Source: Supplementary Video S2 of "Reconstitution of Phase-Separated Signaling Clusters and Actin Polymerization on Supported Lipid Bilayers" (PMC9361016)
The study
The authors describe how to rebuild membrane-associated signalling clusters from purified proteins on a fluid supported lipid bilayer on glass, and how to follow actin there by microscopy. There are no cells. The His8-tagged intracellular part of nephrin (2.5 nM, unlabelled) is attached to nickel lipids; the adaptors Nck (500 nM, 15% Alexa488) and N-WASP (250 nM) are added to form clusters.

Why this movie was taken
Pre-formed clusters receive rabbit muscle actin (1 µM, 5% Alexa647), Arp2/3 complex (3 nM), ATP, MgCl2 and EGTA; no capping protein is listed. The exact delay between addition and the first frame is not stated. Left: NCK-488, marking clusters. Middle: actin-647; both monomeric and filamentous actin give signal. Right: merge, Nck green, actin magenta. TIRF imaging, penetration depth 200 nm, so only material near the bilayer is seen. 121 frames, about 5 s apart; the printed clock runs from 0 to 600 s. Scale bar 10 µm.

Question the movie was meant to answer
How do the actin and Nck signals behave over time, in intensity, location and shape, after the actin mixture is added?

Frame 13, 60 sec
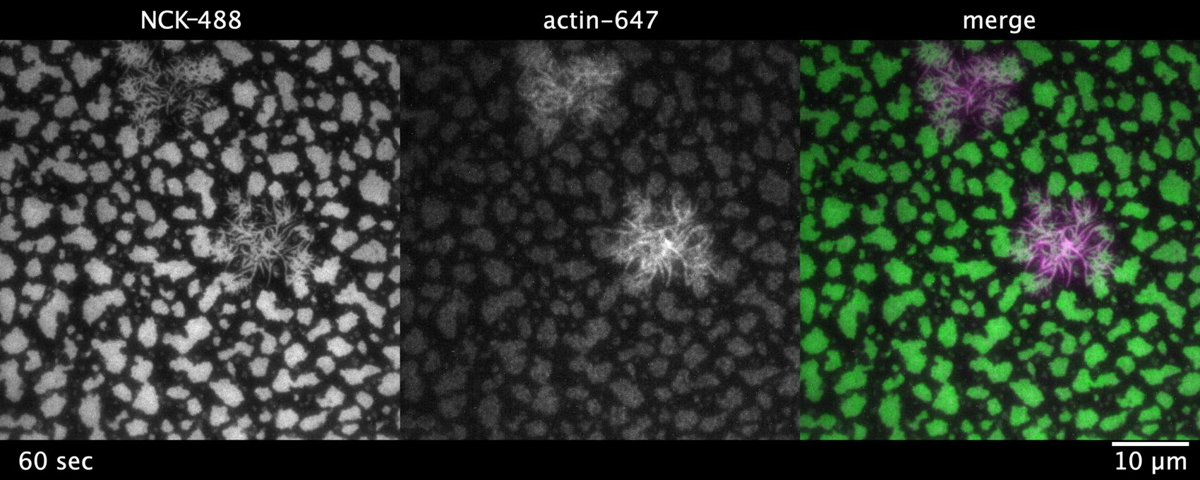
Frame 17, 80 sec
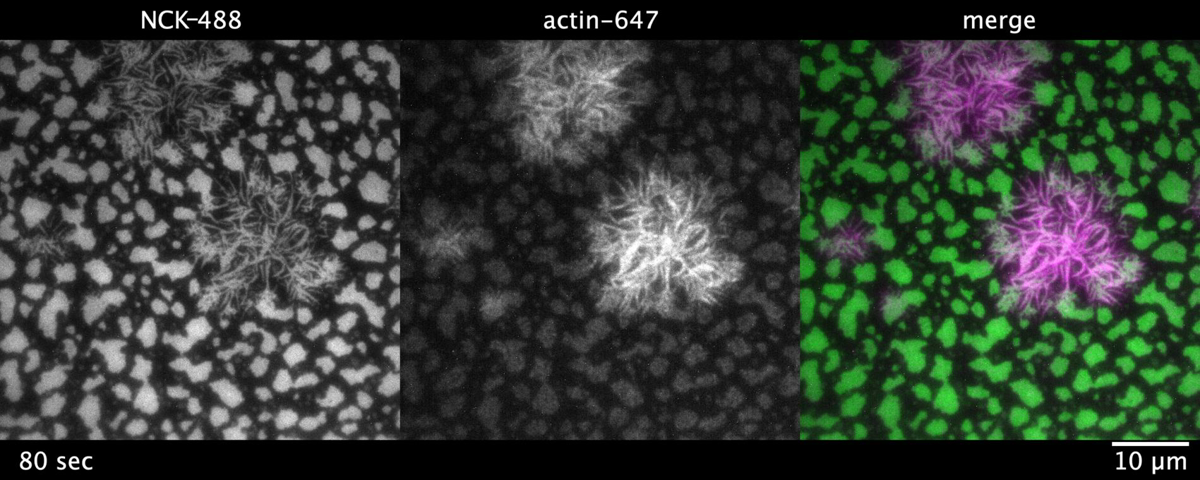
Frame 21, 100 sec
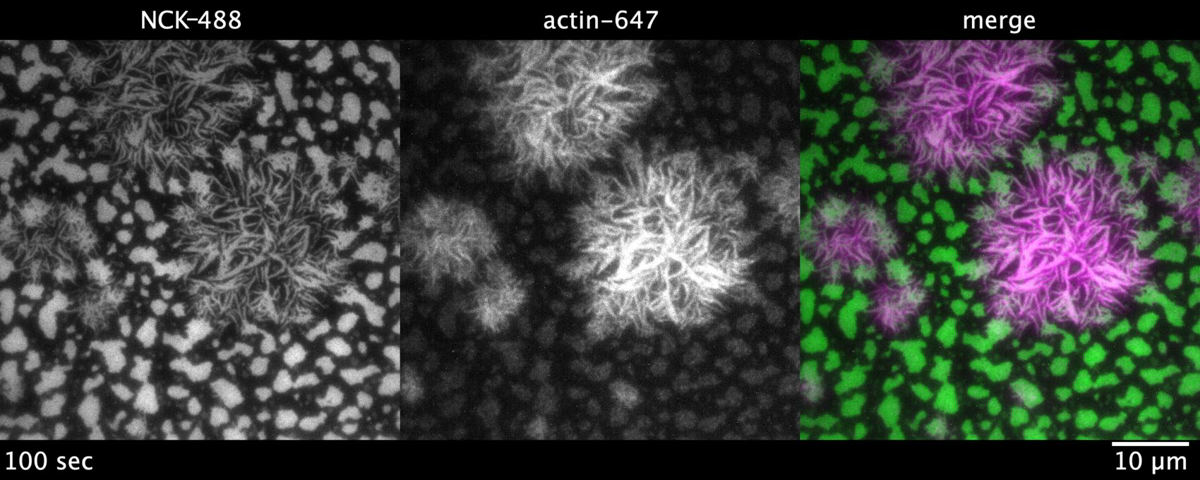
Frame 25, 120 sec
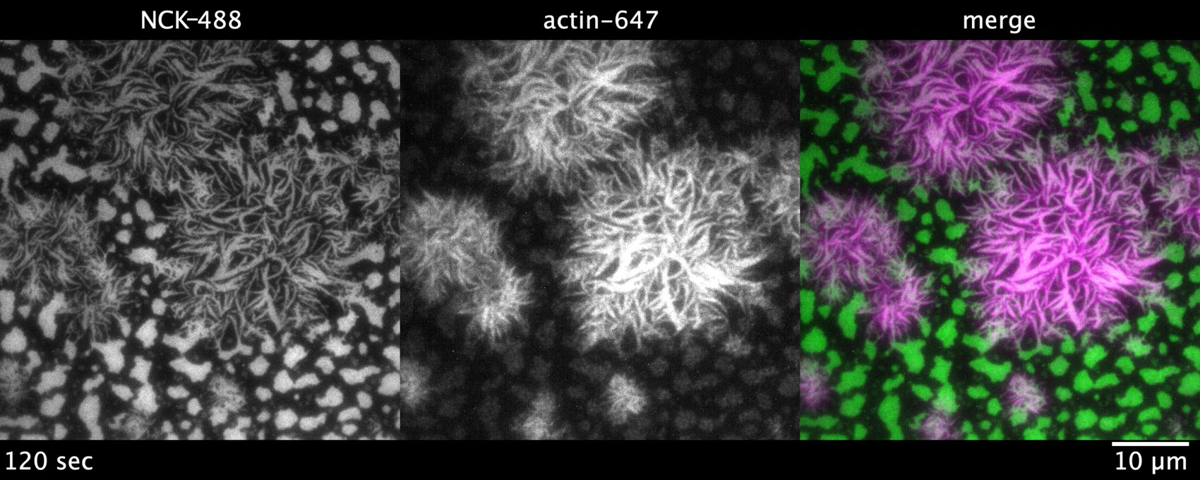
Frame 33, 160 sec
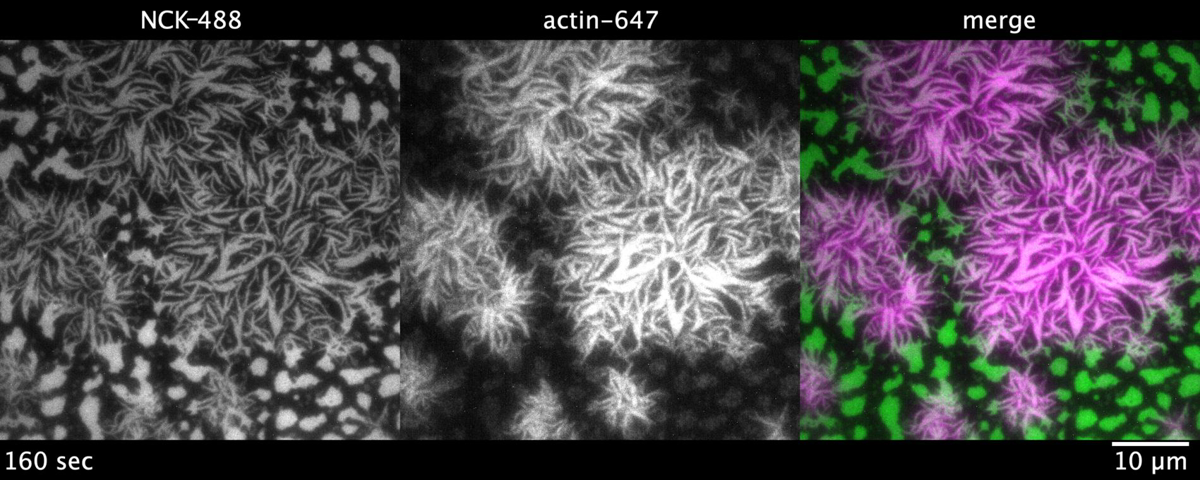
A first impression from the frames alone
The aster front follows a roughly diffusive law (radius squared nearly linear in time) instead of a constant-speed wave. Seen: the noted widths of about 15, 20, 23 and 26 µm at 60, 80, 100 and 120 s give radius squared near 56, 100, 132 and 169 µm². These points are almost linear, with a slope near 1.9 µm²/s, and extrapolate back to about 30 s, when the first tuft becomes visible. By 160 s growth falls below this line. Established: simple autocatalysis with plentiful substrate should give a front of near-constant speed. Inference: something that diffuses may limit the front from the beginning, such as monomer reaching the rim, a membrane-bound nucleator or mobile filament seeds. The deceleration would then be built in and not only a late exhaustion of actin. The widths are rounded and few, so a constant speed followed by slowing is not excluded.

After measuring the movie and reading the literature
Actin patches slow together, whatever their age
In one reconstituted field, the largest spreading actin patch gains area almost steadily for about 40 seconds, but all six measured patches slow with elapsed time rather than with their own age, which argues against a shared diffusive growth law and fits, without proving, a falling actin supply.

What cannot be shown comes first. This is one field without replicate; actin concentration was not varied and Arp2/3 and N-WASP are unlabelled. The cause of slowing is therefore inferred, and one local test of it failed.

When actin and Arp2/3 are added to nephrin/Nck/N-WASP clusters, actin ignites at a few points and spreads as asters. The first reader saw the central aster's squared radius rise almost linearly and proposed a front limited by diffusion from the start.

The measurement is partly right. R² is nearly straight from about 60 to 100 s, at 2.5-3 µm²/s on the movie's scale, but accelerates before and slows after. A smoothly slowing speed fits best in five of five actin front definitions; the Nck front to 120 s is fitted equally well by a square root.

The deciding comparison is between asters of different age. Constants fitted on the central aster were used to predict five others. A speed that falls with clock time beat the diffusive law in all 29 predictions, which are six definitions of the same five asters. It placed four of five within 0.14-0.69 µm; the top aster was missed by about 1 µm. Fitting all six together gives 0.39-0.46 µm against 1.34-1.67. A synthetic diffusive front was correctly recognised, so the test could have found one. Against this, single asters with their own diffusion constants are often fitted acceptably, and in the Nck front slightly better in three of six. They need constants differing about eightfold.

Actin sitting in clusters not yet reached rises until 60 s and halves by 150 s, while Nck there changes little. Earlier work judged such early signal likely monomer. Its field average follows pooled speed as well as a free exponential. But both simply fall with time, and actin measured just ahead of each front does not predict faster spread once the clock trend is removed; the relation is negative. Field-wide depletion remains my best explanation at about 60%. Loss of nucleation factors, cluster ageing and local depletion remain open.

The central front moves several times faster than expected single-filament elongation (established knowledge), while fibres behind stay put; how is unknown. Figure and movie scale bars disagree about twofold.

Figure 4 shows these stills without front speed or area, and the methods and results sections read do not discuss it. Supply-limited network growth is known, most closely in PMC5608943. What is new is narrow: clock-linked rather than age-linked slowing of six asters in one field. Actin titration, replicates and labelled Arp2/3 would test the cause.

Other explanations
1. Diffusive front built into each aster (reader's): ~8%. For: near-linear central R² at 60-100 s; Nck front ties to 120 s; own-D fits acceptable. Against: D must differ ~8-fold between asters (0.56 to 0.07); D from central mispredicts 5 of 5 others.
2. Local monomer depletion around each aster: ~12% as main cause, likely contributor. For: cluster actin falls more near asters. Against: far clusters fall too; local actin ahead does not explain speed beyond the clock.
3. Loss or capture of Arp2/3 or N-WASP, or ageing of clusters: ~15%. Would also follow the clock; neither protein is labelled, so untested. Nck in untouched clusters nearly constant.
4. Constant speed then abrupt stop: ~2%; speed falls smoothly. Constant speed wins 1 of 29 predictions (right aster, half-rise front).
5. Threshold or illumination artefact: ~3%; actin and Nck fronts agree.
6. Outward pushing of the network: not supported; fibres move at most 11 nm/s, the front ~200 nm/s.

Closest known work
Nearest: PMC5608943 (opened). Same: actin supply at the assembly site sets branched-network growth rate, neighbours compete. Differs: NPF patterns with profilin and capping protein, no front crossing condensates. Left as new: age-independent, clock-linked slowing of spreading asters over nephrin/Nck/N-WASP clusters, in one field.
PMC7148320 (opened): growth-depletion feedback and diffusion-limited supply on beads.
PMC4238058 (opened): same cluster system; early weak actin 'likely monomers', variable lag, cluster reshaping; per-cluster kinetics, no front speed in passages read.
PMC5753033 (opened): surface WASP proteins speed elongation about threefold.
PMC10152149 (abstract only): limited monomer pool sets comet speed and lifetime.
PMC11648614 (keyword-read only): N-WASP prewetting; hits only in references.
Case et al. 2019, cited by the source, not found in search and not read.

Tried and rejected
Sector radii contaminated by merging neighbours, so rays were cut where arrival time reverses. Threshold 60 picks up cluster actin before 60 s; bottom aster dropped there for too few rays. First flow script failed and was redone; shift control recovered 2.6 of 3 px. Free power exponent not identifiable (0.74-1.14 for actin with ignition at 25-30 s). Age-exponential law fitted on central mispredicts other asters. Local cluster actin as predictor of front speed beyond clock: came out against. Seven literature searches found no published front law for this system.

